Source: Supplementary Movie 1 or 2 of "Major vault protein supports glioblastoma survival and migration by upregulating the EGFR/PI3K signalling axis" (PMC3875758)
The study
MVP forms the outer shell of vaults, large ribonucleoprotein particles. The authors took H7, a patient-derived glioblastoma line that almost completely lacks MVP, and made a stable MVP-expressing subline (H7/MVP) and an empty-vector control (H7/vc). They compare the behaviour of the two.

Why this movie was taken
It is one of a pair recording the spontaneous behaviour of H7/MVP and H7/vc cells on culture plastic. The file does not say which subline is shown. It is a single phase-contrast field with no fluorescent marker. The methods describe a 24-well plate at 37 °C, CO2-independent medium without serum and images every 5 min, with EGF added in some experiments; whether serum or EGF was present here is not stated. The printed clock runs from 15 April 2011, 08:00 to 19 April, 07:18, about 95 h; distinct images are about 15 min apart. No scale bar is given.

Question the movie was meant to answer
How, and how far, do individual cells of this subline move on plastic over time?

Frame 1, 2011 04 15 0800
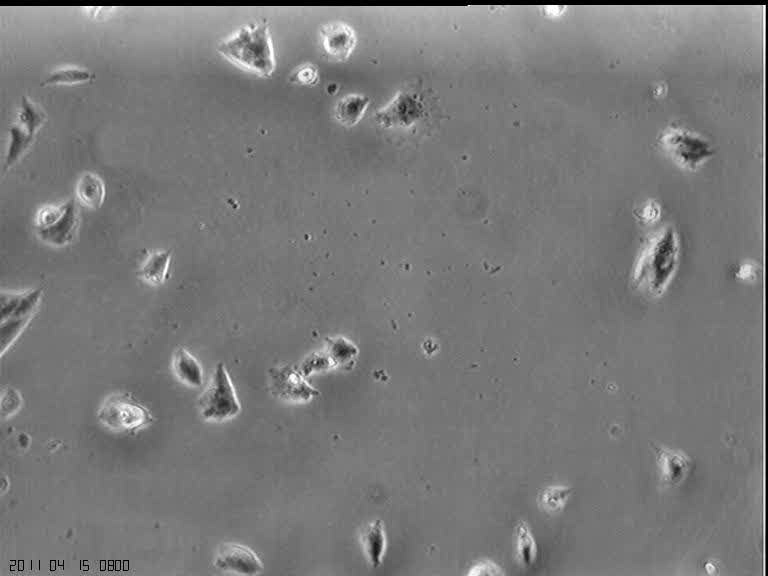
These are patient-derived H7 glioblastoma cells growing as adherent individuals on plastic, either the MVP-expressing subline or its empty-vector control; nothing in the image tells us which. In migrating cells generally, actin polymerisation pushes a lamellipodium forward, integrin adhesions grip the substrate, and myosin contraction pulls the rear along. MVP builds the shell of vaults and has been linked in other work to growth-factor and survival signalling, so it could alter how often cells polarise, how long they persist, or whether they survive. The movie tests how far individual cells travel over about four days.

At the start the population is sparse, with roughly thirty cells, most single or in twos and threes, and a wide cell-free area in the middle, so contact should restrict movement little. Most cells are attached but only modestly spread. Some are triangular, with one drawn-out corner and taut, concave or straight edges that suggest tension between adhesion sites; others are compact spindles, which are probably bipolar. A few are rounded and phase-bright, meaning thick and weakly spread, which could be incomplete attachment, mitosis or stress. Ragged, granular cells and scattered debris suggest some damage or death. Shape hints at polarity, but one frame cannot show direction or speed.

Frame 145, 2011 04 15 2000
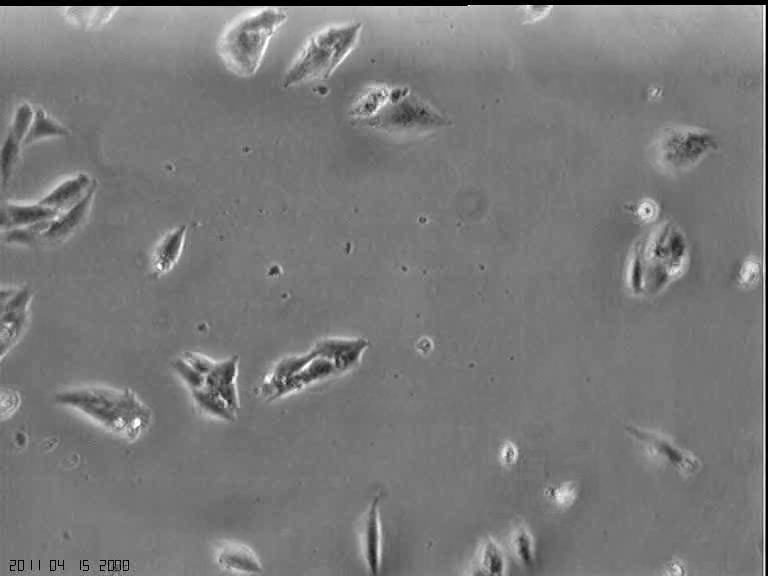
Over these twelve hours most cells spread, polarise and settle against neighbours, but one small cell travels. A narrow spindle extends from the bottom-edge group, lets go by about 16:30 and crosses open plastic for roughly four of its own lengths by 20:00. It brushes a rounded cell around 18:00 and moves on, so contact alone does not stop it.

The larger cells stay roughly in place. The isolated cell at lower left, rounded at first, flattens and draws out a long tapered end, and the lower-right cell becomes a slender spindle, so actin protrusion and adhesion are probably remodelling shape without the coordinated rear release that travel needs. The ragged three-cell chain consolidates into a smooth-edged group, and the spindle-triangle pair becomes a tight cluster, suggesting stable contact.

That cluster and the one at the left edge now contain more distinct cell bodies. Around midday the left-edge group held a bright, rounded cell, so division is likely, though overlap is possible. Most ragged cells smoothed out and spread, so many were probably still attaching. A bright, two-lobed body tumbles about near the bottom from 10:00 and is gone by 14:00; its erratic path suggests an unattached, perhaps dying cell.

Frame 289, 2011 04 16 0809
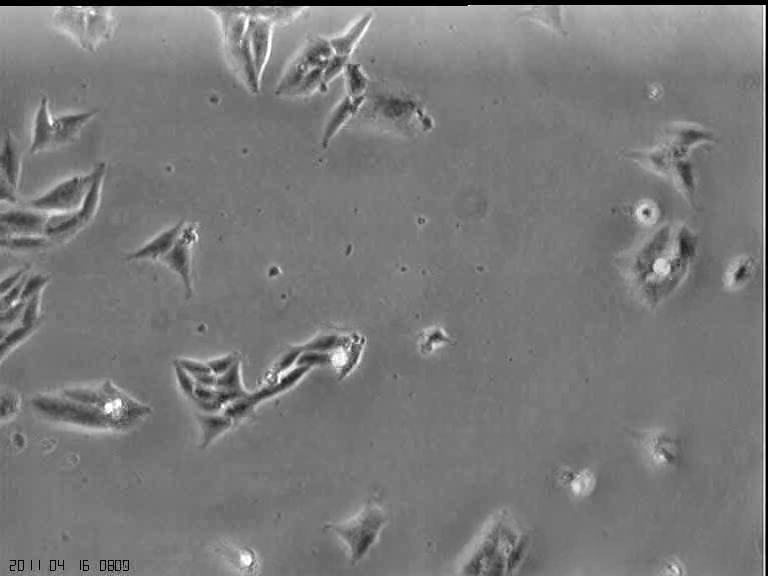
The population is mainly growing in place, with migration still the exception. The small, phase-bright traveller keeps going: it moves steadily from 20:00 to about 05:40, alternately rounding and elongating, over about six more of its own lengths, then settles beside a small round body. Contact may have stalled it, although it passed an earlier neighbour without stopping.

Division is likely in the upper pair at the left edge, where a bright, rounded cell is followed within about four hours by two spread, pointed cells. The four-sided cluster also brightens briefly and then shows more cell bodies, so its growth is probably proliferation without dispersal. The isolated cell above it, carrying a small granular body, opens between about 04:00 and 08:00 into two pointed bodies. No rounded stage is visible, so a pair that had been overlapping fits as well as division. By 08:09 a slender cell bridges the cluster to the neighbouring chain, so protrusion is joining colonies.

Rounding alone does not prove mitosis: the lower-right spindle rounds for hours, then respreads without clear daughters, and the bottom spindle rounds and becomes multipolar. Bright material at the chain's end persists about eight hours, long for one mitosis, so repeated divisions or a dying cell are possible.

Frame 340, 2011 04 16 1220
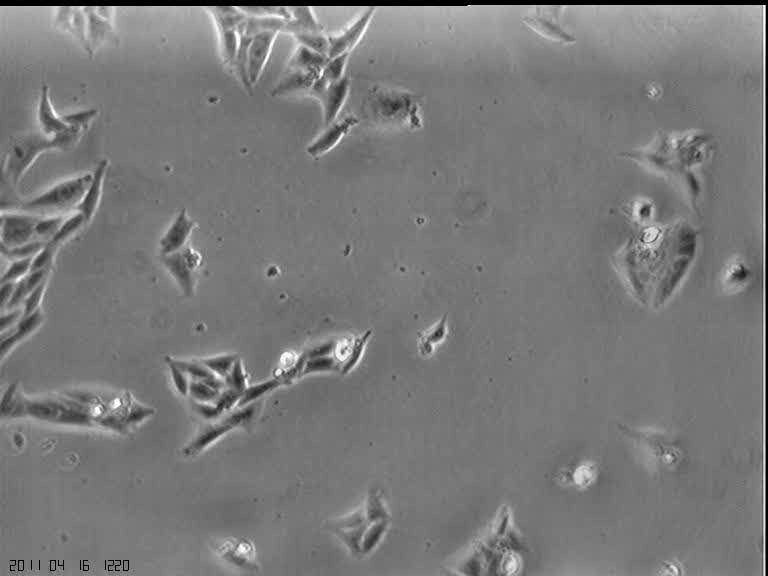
The population keeps filling in locally: groups proliferate and join while almost no cell crosses open plastic. The two left-edge groups meet and form one continuous sheet, the lower-left spindle group connects with the cell at the edge, and the clusters at the top link up. Short-range spreading and probably added daughters could close these gaps without directed migration.

In the bottom group a rounded, bright cell is present at about 10:10 to 11:00 and gone by 11:30, a timescale that fits mitosis; another has rounded by 12:20. The star-shaped cell beside it now resolves into about three bodies, so I should revise my doubt: its earlier rounding was probably a division whose daughters stayed pressed together.

The isolated pair withdraws its long process and pivots around its shared contact, reshaping with little net travel. The body at the chain's end remains bright and becomes ring-like, favouring a dying or vacuolated cell over mitosis. A second has just rounded mid-chain; its fate is open.

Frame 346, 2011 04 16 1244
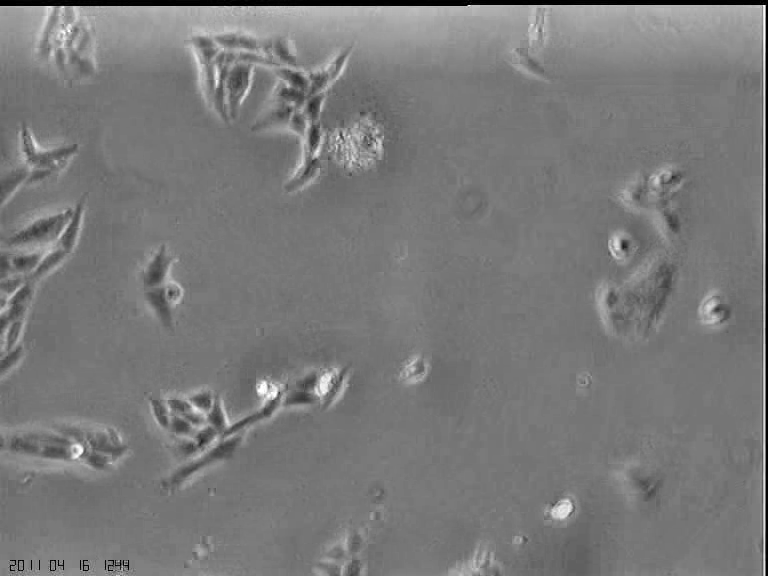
The cells appear to have been physically disturbed rather than to have migrated: every group shifts by the same amount while keeping its arrangement, so the plate or stage moved. Most loose debris vanishes by 12:34, as do bright round bodies on the right-hand and lower-left groups. A wash or medium exchange probably removed weakly attached material, whereas the spread cells held on through their adhesions. Whether EGF or another treatment was added cannot be told.

Some cells may be reacting. The small motile cell retracts its points and rounds up, and the lower-right tapered cell loses its long process, consistent with contractility outpacing adhesion, although focus and compression blur thin processes. The flat granular cell beside the top cluster turns bright and coarsely granular without leaving its place; blebbing or death is possible.

Mid-chain, the recently rounded cell now appears as two adjacent bright bodies, favouring division, though fragmentation remains possible. The ring-like body at the chain's end stays attached.

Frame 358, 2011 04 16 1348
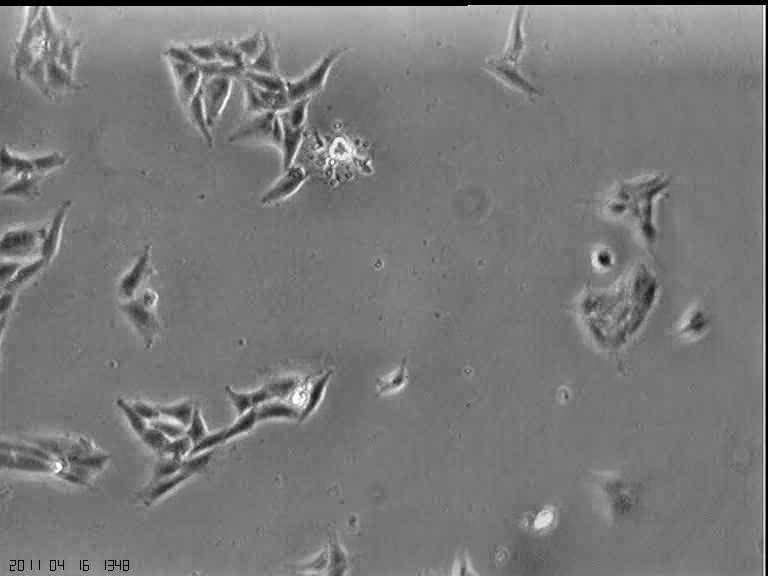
The spread cells come through the disturbance well: one probable division completes, while one cell almost certainly dies. Mid-chain, the two adjacent bright bodies flatten by 13:08 and by 13:28 have merged into the chain as dark, pointed cells. Two daughters re-adhering after mitosis explain this better than fragmentation, and they stay beside their neighbours, so the group grows without dispersing.

The granular cell beside the top cluster does the opposite. It shrinks to a bright core ringed by small vesicle-like pieces by 13:28 and does not respread, which suggests contraction, blebbing and loss of adhesion during death. Whether this is apoptosis or necrosis, or was triggered by the handling, cannot be told.

The small motile cell regrows a point by 13:08, so its rounding was transient, and the rounded cell at far right also flattens and becomes angular. The isolated pair sharpens its opposite tips without separating. The whole field shifts together again, so this displacement is not migration.

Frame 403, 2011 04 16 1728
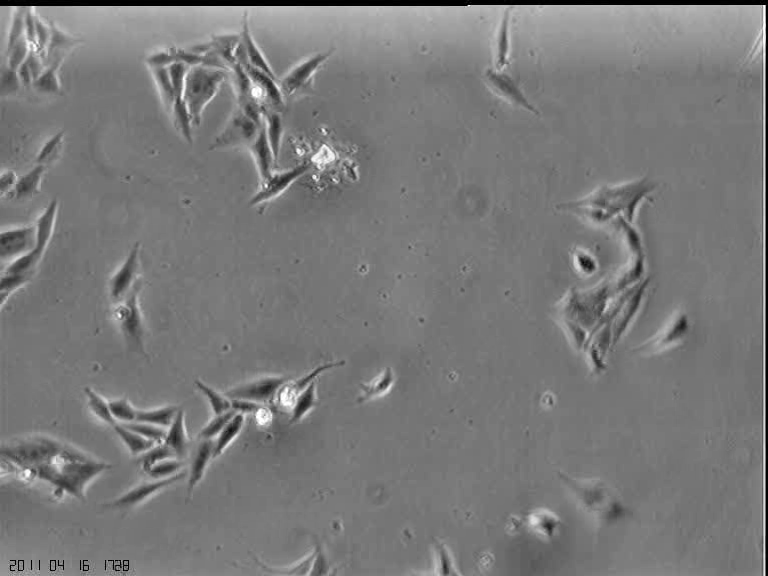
The groups are loosening and rearranging at their joins, so cell-cell contact here is reversible: I had treated the bridge between the bottom cluster and the chain as lasting, but it comes apart. The bridging spindles pivot downward from about 15:48, and by 17:28 a gap separates the two groups. The cluster's lowest cell slides outward, and a cell on the top cluster's flank also separates. Contractile pull plus weak junctions could explain this, giving short-range spread without long journeys.

The right-hand groups do the reverse, linked by 17:28 through a curved string of elongated cells, while the flat sheet resolves into spindles. The small motile cell only follows the field's drift.

Brief rounding fits mitosis in the top cluster (one cell bright at 14:28, gone by 15:08), although daughters are not resolved. Another there has been bright since 16:38, and a chain cell has just rounded; both outcomes are open. The granular cell remains fragmented, supporting death.

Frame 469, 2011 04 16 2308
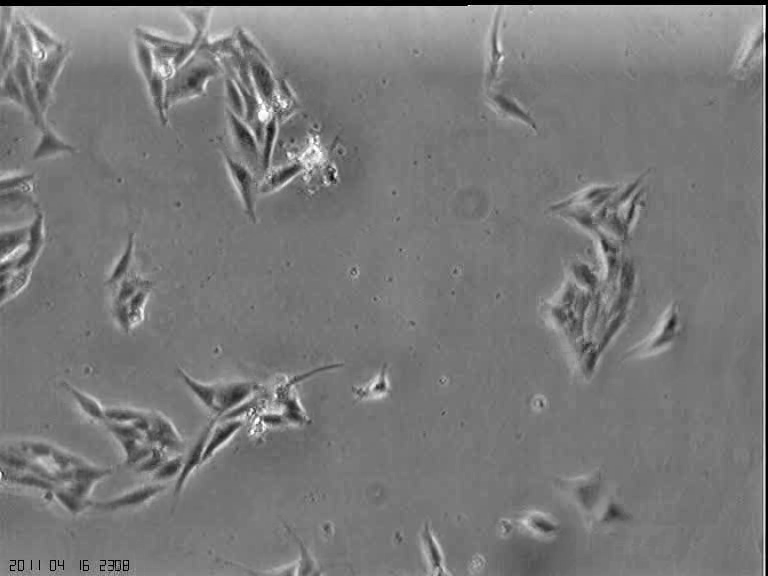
The population is expanding mainly by division, and the isolated pair shows it best. Its upper cell is rounded at 19:29, and by 20:18 two dark bodies lie in its place. The lower cell then rounds at 21:18, becomes lobed by about 22:00 and flattens by 23:08 into a cluster of apparently two or more cells. Two successive mitoses fit this timing, leaving about four cells still in contact.

The chain both loses and gains cells. Its long-lived bright bodies break into small granules from about 21:00, so at least one is probably dying. Its pointed end cell rounds at 21:18 and spreads from 22:20 into two dark bodies, fitting mitosis. In the top cluster a second bright body appears beside the first by 18:30 and has flattened by 19:50, again at mitotic pace, whereas the first, bright since 16:38, now looks too long-lived for a normal mitosis. A cell on that cluster's outer flank turns bright and granular by 20:38 and stays so, probably degenerating.

Contacts keep changing. The bottom cluster compacts after brief roundings, and the gap to the chain nearly closes, so their separation was temporary. The cell inside the right-hand curve joins the group, closing the hollow. The small motile cell remains stalled, and dispersal is limited.

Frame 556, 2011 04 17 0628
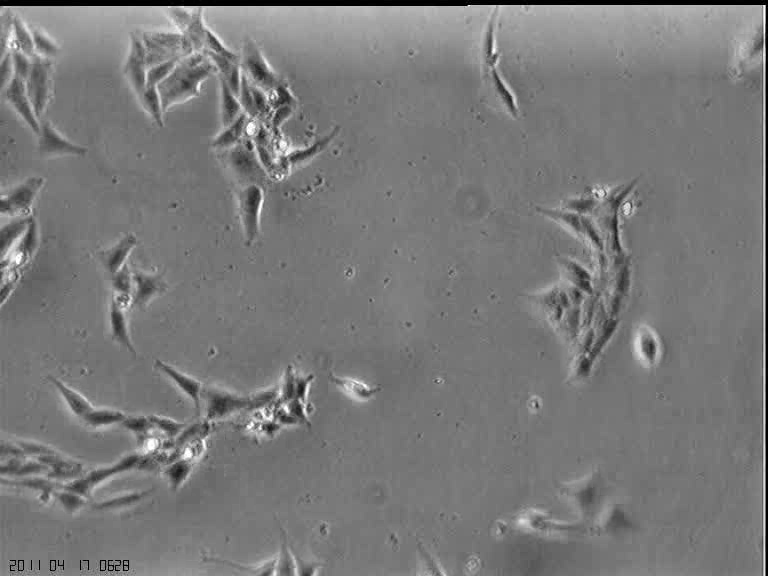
The isolated foursome now bears out the two divisions inferred earlier: the crowded daughters spread by about 02:48 into separate pointed cells arranged around a small granular body and stay clustered, so they push apart without yet dispersing. That body has ridden on these cells since the first day and never flattens, so it is probably adherent debris.

Adhesion is turning over elsewhere. The small motile cell rounds by 01:28, stays round past 05:08, then re-elongates by 06:28 without clear daughters. Transient detachment or a delayed or failed mitosis would fit. The tapered cell beside the right-hand group also retracts and remains a raised oval, outcome open. On that group's near margin a cell thickens by 05:08, is bright and lobed at 05:48 and flat by 06:28, fitting mitosis.

The bottom cluster and chain have merged again, while the chain's long process shortens and is gone by about 03:58. Bright bodies at their junction could be mitotic or dying. Near the top cluster, the dead cell's fragments largely disperse while neighbours extend into the area. At lower right, a cell reaches its neighbours with a long process, again short-range contact rather than migration.

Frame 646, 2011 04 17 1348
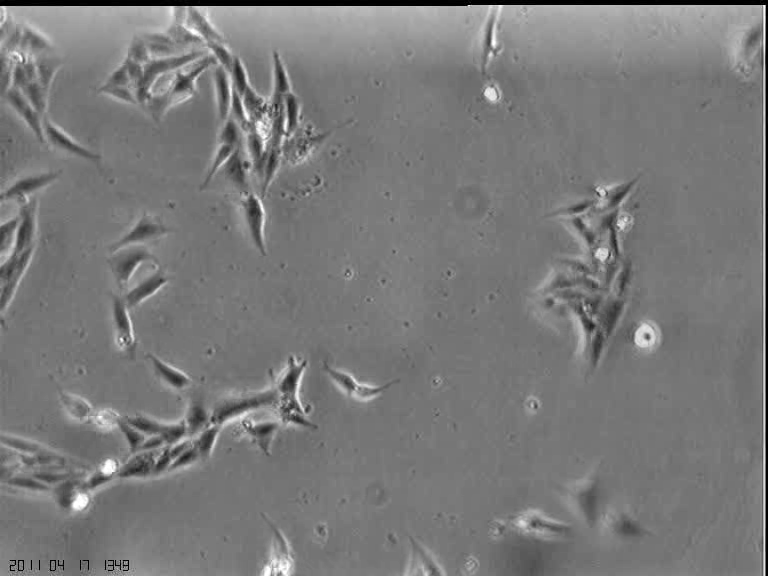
The isolated foursome is starting to separate: the upper cell has lost contact by about 08:49, and gaps open among the others, though each has moved only a short way. The small granular body shifts with the lower cell and jumps to its far tip by about 11:48, which supports its being debris stuck to a cell.

Division likely continues inside the groups. A cell on the top cluster's flank is round at 07:38 and flat by 08:49, and one at the right-hand group's edge rounds and respreads around 10:08, both fitting mitosis, though daughters are not resolved. In that group's upper neck a second cell brightens beside a persistently bright one around 11:00 and is flat by 13:18. Other rounding is ambiguous: the lower cell of the top spindle pair is round from about 09:30 to 13:48, long enough to suggest arrest or death, while the raised oval beside the right-hand group becomes spherical by 12:38.

Debris from the dead cell collects against the top cluster's long-process cell and makes it look granular, but the spindle beneath keeps its shape, so it need not be dying. The small motile cell respreads into a crescent but barely travels, so its rounding was reversible.

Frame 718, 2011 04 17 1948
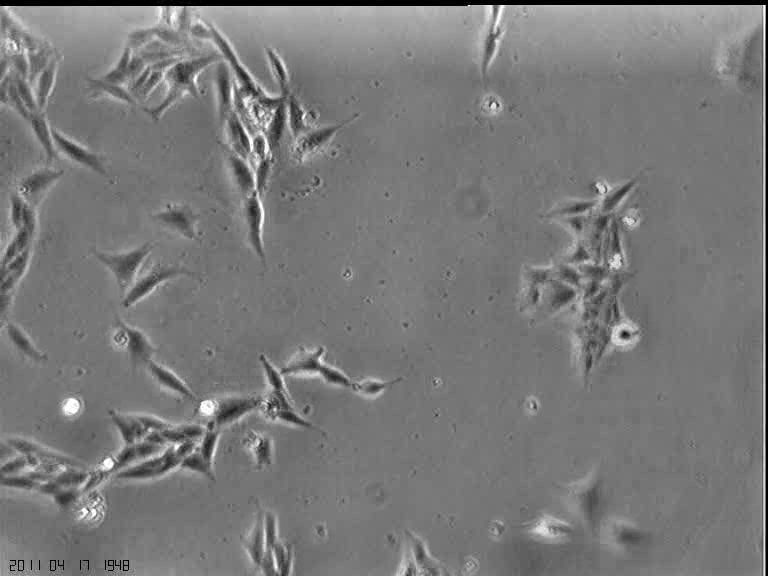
Proliferation and cell death are running side by side, while cells move mostly a body length or so. At the bottom edge, a bright cell gives way to several dark spindles by 15:48, and one rounded at the chain's left end from about 14:28 is gone by 17:08; both fit division. The neighbouring pale cell loses contact with the chain by 14:48, then rounds by about 19:00, outcome open.

Where the bottom cluster meets the chain, a round body becomes two-lobed and then breaks into vesicles by about 19:00, favouring death. The top pair's rounded cell also dims and turns granular without respreading, so arrest or death is likely. The debris-laden spindle on the top cluster keeps its smooth outline, so it survives beneath the debris.

The former foursome disperses by changing partners: its lower cell links through a lone spindle to the chain from 14:48, then loses the upper pair by 19:48, while its upper cell drifts about one body length off. The chain's end also reaches the crescent-shaped cell, so protrusion keeps bridging short gaps. The sphere beside the right-hand group stays round as it reaches the group's edge, which argues against normal mitosis.

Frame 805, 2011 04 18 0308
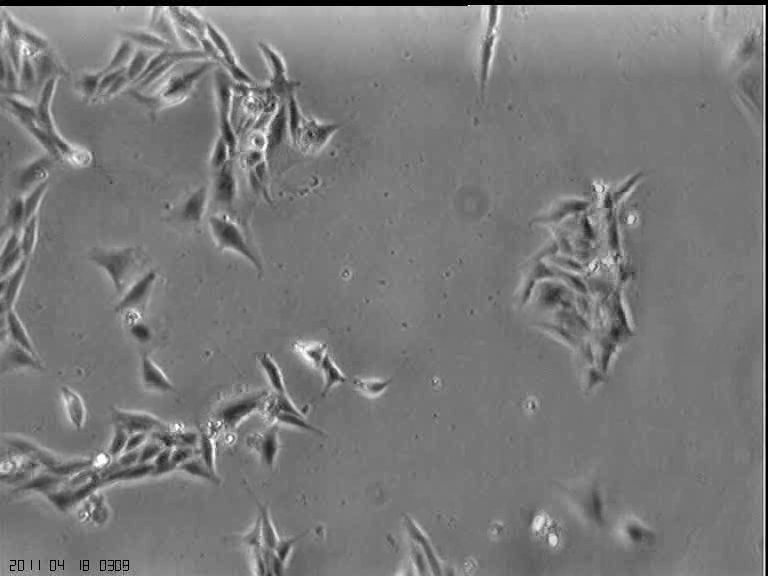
The longest rapid displacement so far belongs to a cell that has let go. The top pair's long-rounded lower cell separates by 21:08, leaving specks behind, and glides in a nearly straight line to the right-hand group by 21:48, about two and a half spread-cell lengths in 50 minutes. It never spreads on the way, then slides along the group's edge and shrinks to a small bright remnant. Drift or rolling of a detached, probably dying cell fits better than crawling.

The former foursome's upper cell shifts less than one body length, and the top cluster's lowest cell swings toward it, so their contact by about 00:48 reflects both. The foursome's lower cell meets the pair again by 23:28, then shrinks to a compact dark body. The chain's right-hand end breaks from the crescent cell's group by 23:28.

Division probably continues. The pale cell rounded by the chain is a doublet at 21:08, then flattens into one oval outline, so incomplete cytokinesis is possible. The bright lower-right cell rounds by 01:58 and forms two bodies by 03:08, fitting mitosis or fragmentation. A left-edge spindle's end has just rounded.

The chain's bright sphere breaks into granules by about 23:58, favouring death. The right-hand group's long-lived sphere darkens and flattens against the group from 22:18, so its rounding was reversible.

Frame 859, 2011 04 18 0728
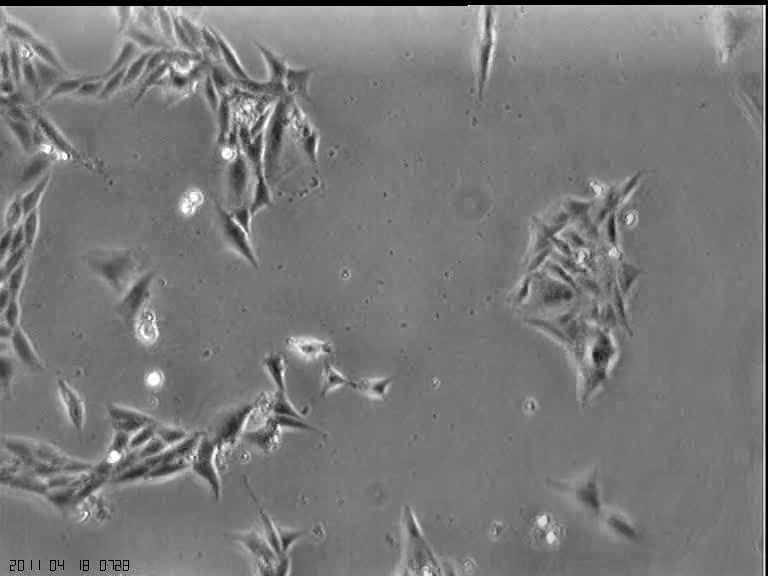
The population is in a burst of rounding, with division and death both likely, while net travel stays small. The former foursome's upper cell, beside the top cluster, loses contact by 04:28, rounds by 06:48 and is two-lobed by 07:28, a pace that fits mitosis. The foursome's dark lower cell re-extends, then also rounds by about 07:28. The lone spindle above the chain is spherical by 03:48 but still round at 07:28, so mitotic delay or death is possible. A cell on the top cluster's outer flank rounds by 04:28, then gives way to granules and narrow dark cells by 06:08, fitting division or fragmentation.

At the left edge, the rounded spindle end respreads into a pointed cell by 04:28, then becomes thin and beaded with bright bodies by 07:28, suggesting a degenerating cell or a retracting process.

Contacts still turn over: the top row joins the left-edge group by 04:28, while one crescent-group member breaks away by 05:28. The pale doublet by the chain keeps a single tapered outline, so if it is dividing, its separation is very slow.

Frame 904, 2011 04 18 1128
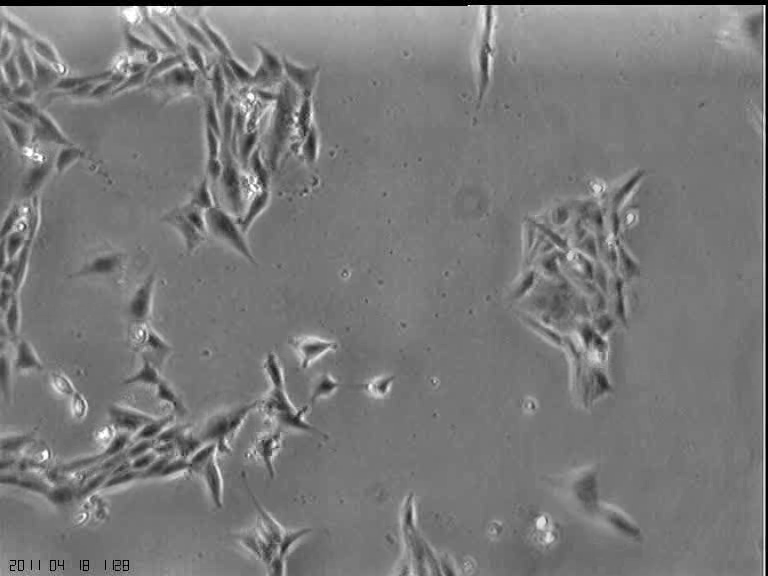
Several of the rounded cells turn out to have been dividing. The two-lobed cell beside the top cluster flattens into two pointed daughters by 08:18, and they spread back against the cluster by 10:48. The foursome's rounded lower cell becomes a bright doublet by about 08:10 and two dark bodies lie beside its persistent ring-like debris by 08:58, so it too has probably divided, within minutes of its relative. The lone spindle above the chain also divides despite staying round for over four hours: a bright doublet at about 08:28 becomes two dark, pointed cells by 09:28, so its mitosis was slow rather than fatal. These daughters then bridge toward the chain, filling space without real travel.

The pale doublet by the chain narrows into two ovals by 11:28, still touching at a waist, which fits incomplete cytokinesis with late or stalled abscission.

A cell at the right-hand group's lower end is bright at 10:08 and flat by 10:48, fitting mitosis. The granular cell at the chain's right end rounds, then re-extends processes by 11:28, so it still adheres. Newly rounded cells at the top edge remain open.

